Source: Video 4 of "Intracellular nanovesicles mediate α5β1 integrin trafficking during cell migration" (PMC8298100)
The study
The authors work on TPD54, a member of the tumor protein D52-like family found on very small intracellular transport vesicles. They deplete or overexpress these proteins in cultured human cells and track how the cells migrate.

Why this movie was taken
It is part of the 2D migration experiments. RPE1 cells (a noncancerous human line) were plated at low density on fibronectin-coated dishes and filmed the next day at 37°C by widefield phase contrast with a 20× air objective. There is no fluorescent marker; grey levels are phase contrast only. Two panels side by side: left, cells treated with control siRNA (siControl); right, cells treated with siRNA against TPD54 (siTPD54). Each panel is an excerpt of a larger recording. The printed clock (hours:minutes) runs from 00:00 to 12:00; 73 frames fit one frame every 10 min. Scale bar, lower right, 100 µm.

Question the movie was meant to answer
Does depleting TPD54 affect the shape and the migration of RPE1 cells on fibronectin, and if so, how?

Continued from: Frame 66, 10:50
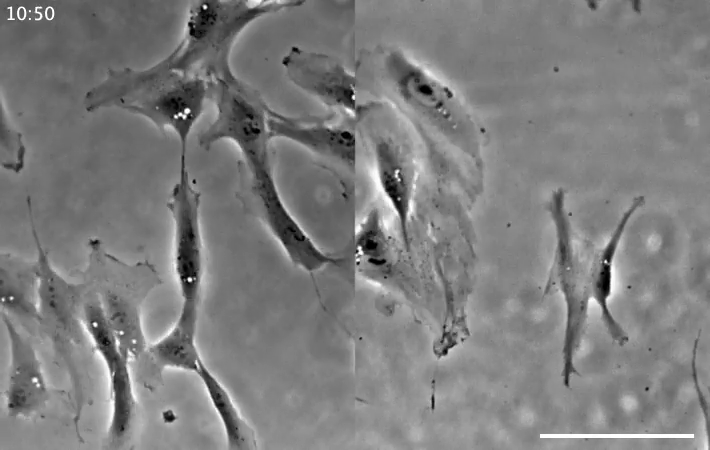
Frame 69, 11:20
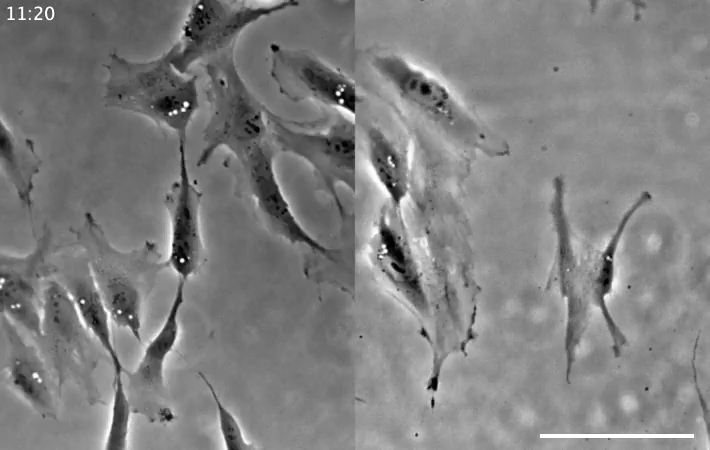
Contacting control cells withdraw and redirect. The lower central cell pulls its end back by about 13 µm, while the daughter that had spread upward keeps its body roughly in place, narrows, and fans a lamella at its opposite end, so the contact is stretched into a thin stalk. This resembles contact inhibition of locomotion, although adhesion still holds the pair. The daughter's link to its sister thins by 11:10 and is barely visible at 11:20, so separation is near but not complete; I cannot say whether it is a bridge or an ordinary process. The cell behind the middle-right cell moves its nucleus another 20 µm or so along the stalk, closing on that cell while its own rear end stays attached.

The central TPD54-depleted cell's nucleus shifts only a few micrometres, yet its side lamella narrows into a separate process that reaches about 15 µm into free space by 11:10. The ruffled edge at its tail splits into two tips, one advancing about 20 µm along the old retraction fibre. That tip runs into the leading edge of a neighbour whose body is moving over the tail, so it is probably the neighbour's front rather than renewed rear protrusion. The right-hand cell lengthens its upper arm by 8 µm without translocating.

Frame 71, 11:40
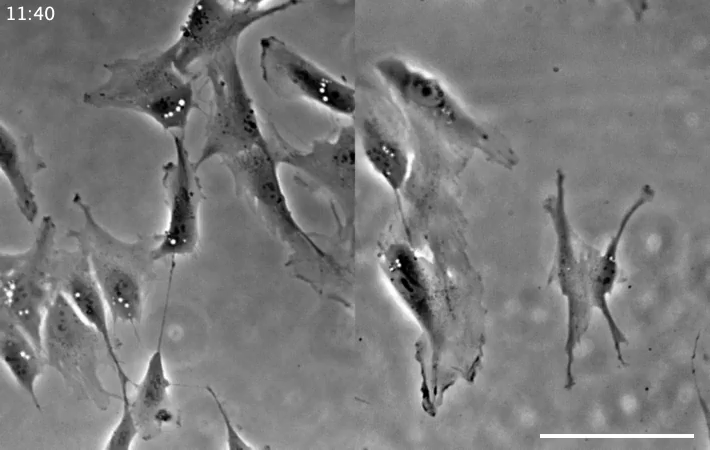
Control cells are separating from contact by pulling in one end. The upper daughter withdraws its thick stalk from the lower central cell by about 40–45 µm, mostly by 11:30, while its nucleus moves about 25 µm away and the cell becomes compact; the lower central cell squares off its own end and retreats a further 15 µm. Only a strand roughly 60 µm long still joins them, so contraction has outrun full release. A fine strand to the sister also persists at 11:40. The cell behind the middle-right cell slows, its nucleus creeping only about 7 µm further in the same direction, while a lamella spreads at its lower end.

The central TPD54-depleted cell's nucleus moves only a few micrometres and its new process gains about 10 µm. Lamella fills the gap between the two ruffled tips at the tail's end, while the overlapping neighbour's nucleus advances roughly 10 µm toward them, so the neighbour probably makes much of that edge. The right-hand cell forks its upper-left arm and narrows its lower foot, with its nucleus fixed: remodelling without translocation.

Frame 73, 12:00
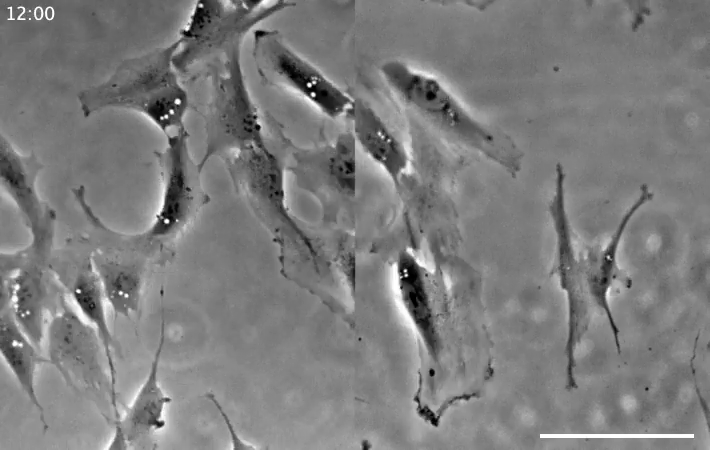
Control cells end the movie by rebuilding contacts as well as releasing them. The cell behind the middle-right cell and a right-hand neighbour spread lamellae that close most of the gap between them, while its lower front broadens by roughly 10 µm. The left-edge cell's process reaches the cells below by 11:50. The lower central cell draws in its end by about 10 µm, and its strand to the dividing pair's upper daughter thins to a beaded thread; the daughter's link to its sister is no longer discernible.

The central TPD54-depleted cell's nucleus barely moves, while its side process gains about 5 µm. At its tail, the two ruffled tips now share one continuous arched edge, as the overlapping neighbour's nucleus advances another 8–10 µm toward it. That edge is probably mostly the neighbour's leading edge, so the tail's own end can no longer be followed. The right-hand cell loses its fork and withdraws its lower foot by about 8 µm without translocating.

Across 12 h, the central and right-hand depleted cells kept long extensions and moved little, probably through slow rear release and poor polarity. Another depleted cell beside them nevertheless travelled about 110 µm after 06:10, so weak displacement is not uniform. Vesicle trafficking itself remains unseen.

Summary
RPE1 cells migrate by coupling actin-driven protrusion to release of rear adhesions. Control cells stretched and retracted repeatedly: the central cell's tail came in by 02:10, and it then ran persistently behind one lamellipodium, its front gaining 35–55 µm per hour until 04:40. Controls also made tails, but usually retracted them, sometimes in one snap (06:30, 08:20). As cells met, they joined, redirected or separated. One control cell probably divided at 02:30 and two more did so by 09:50 and 10:00.

The central TPD54-depleted cell kept a tail of roughly 160 µm for over seven hours. From about 07:30 the tail thinned to a thread where a neighbour touched it, and between 09:40 and 10:00 its body withdrew about 20 µm, leaving the beaded end still fixed to the fibronectin. Meanwhile its front and side lamellae kept remodelling. Its nucleus ended roughly 60–65 µm from its start, mostly after 04:40, whereas the central control cell covered about 230 µm in its first 8 h. The lower-right depleted cell, if it is the same one throughout, drifted by about 50–60 µm while extending competing arms. A third depleted cell, left of the central one, travelled about 110 µm between 06:10 and 12:00. By 12:00 neighbours obscure the central cell's tail.

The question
The movie answers partly. Depleted cells show long tails and multiple arms (00:00, 04:40), and the central tail persists through 07:30. The 04:40 frame shows the contrast best: a compact control cell behind one lamellipodium, beside a triangular depleted cell anchored by its tail. Migration looks slower and less effective in two of the depleted cells, but the third shows that it is not abolished. Delayed rear release and poorly confined protrusion probably contribute. However, these are few cells from selected excerpts, controls vary and make tails too, and the control field becomes more crowded. Average speed and persistence need many tracked cells. Trafficking, integrins and knockdown efficiency are not visible.

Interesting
1. The central depleted cell retracted side lamellae and corners while its tail end held (06:40, 09:10), and it finally left that end behind on a retraction fibre (10:00). Its defect may be local adhesion stability rather than weak contractility. Confidence is moderate for the behaviour, low for the mechanism. Paxillin and active-integrin imaging, myosin activity sensors, laser cutting of the tail and siRNA-resistant TPD54 rescue would test it.

2. A control tail snapped soon after touching a neighbour (06:20–06:30). The depleted tail, touched by 07:20, did not snap but narrowed to a thread at the contact by 08:00 while its end stayed anchored. Contact might trigger withdrawal in both, with stable adhesion turning a snap into slow thinning. Another control contact at 07:40 caused no snap, so confidence is low. Scoring many matched collisions on micropatterned lines would test it.

3. Rounded control cells stayed tethered by thin processes at 09:30, and the daughters below the central pair spread at opposite ends. In cultured cells on micropatterns, retraction fibres guide spindle orientation (PMC4169662), and they may do so here. Confidence is high for the two late divisions, low for guidance. Chromosome and spindle labels with fibre cutting would test it.

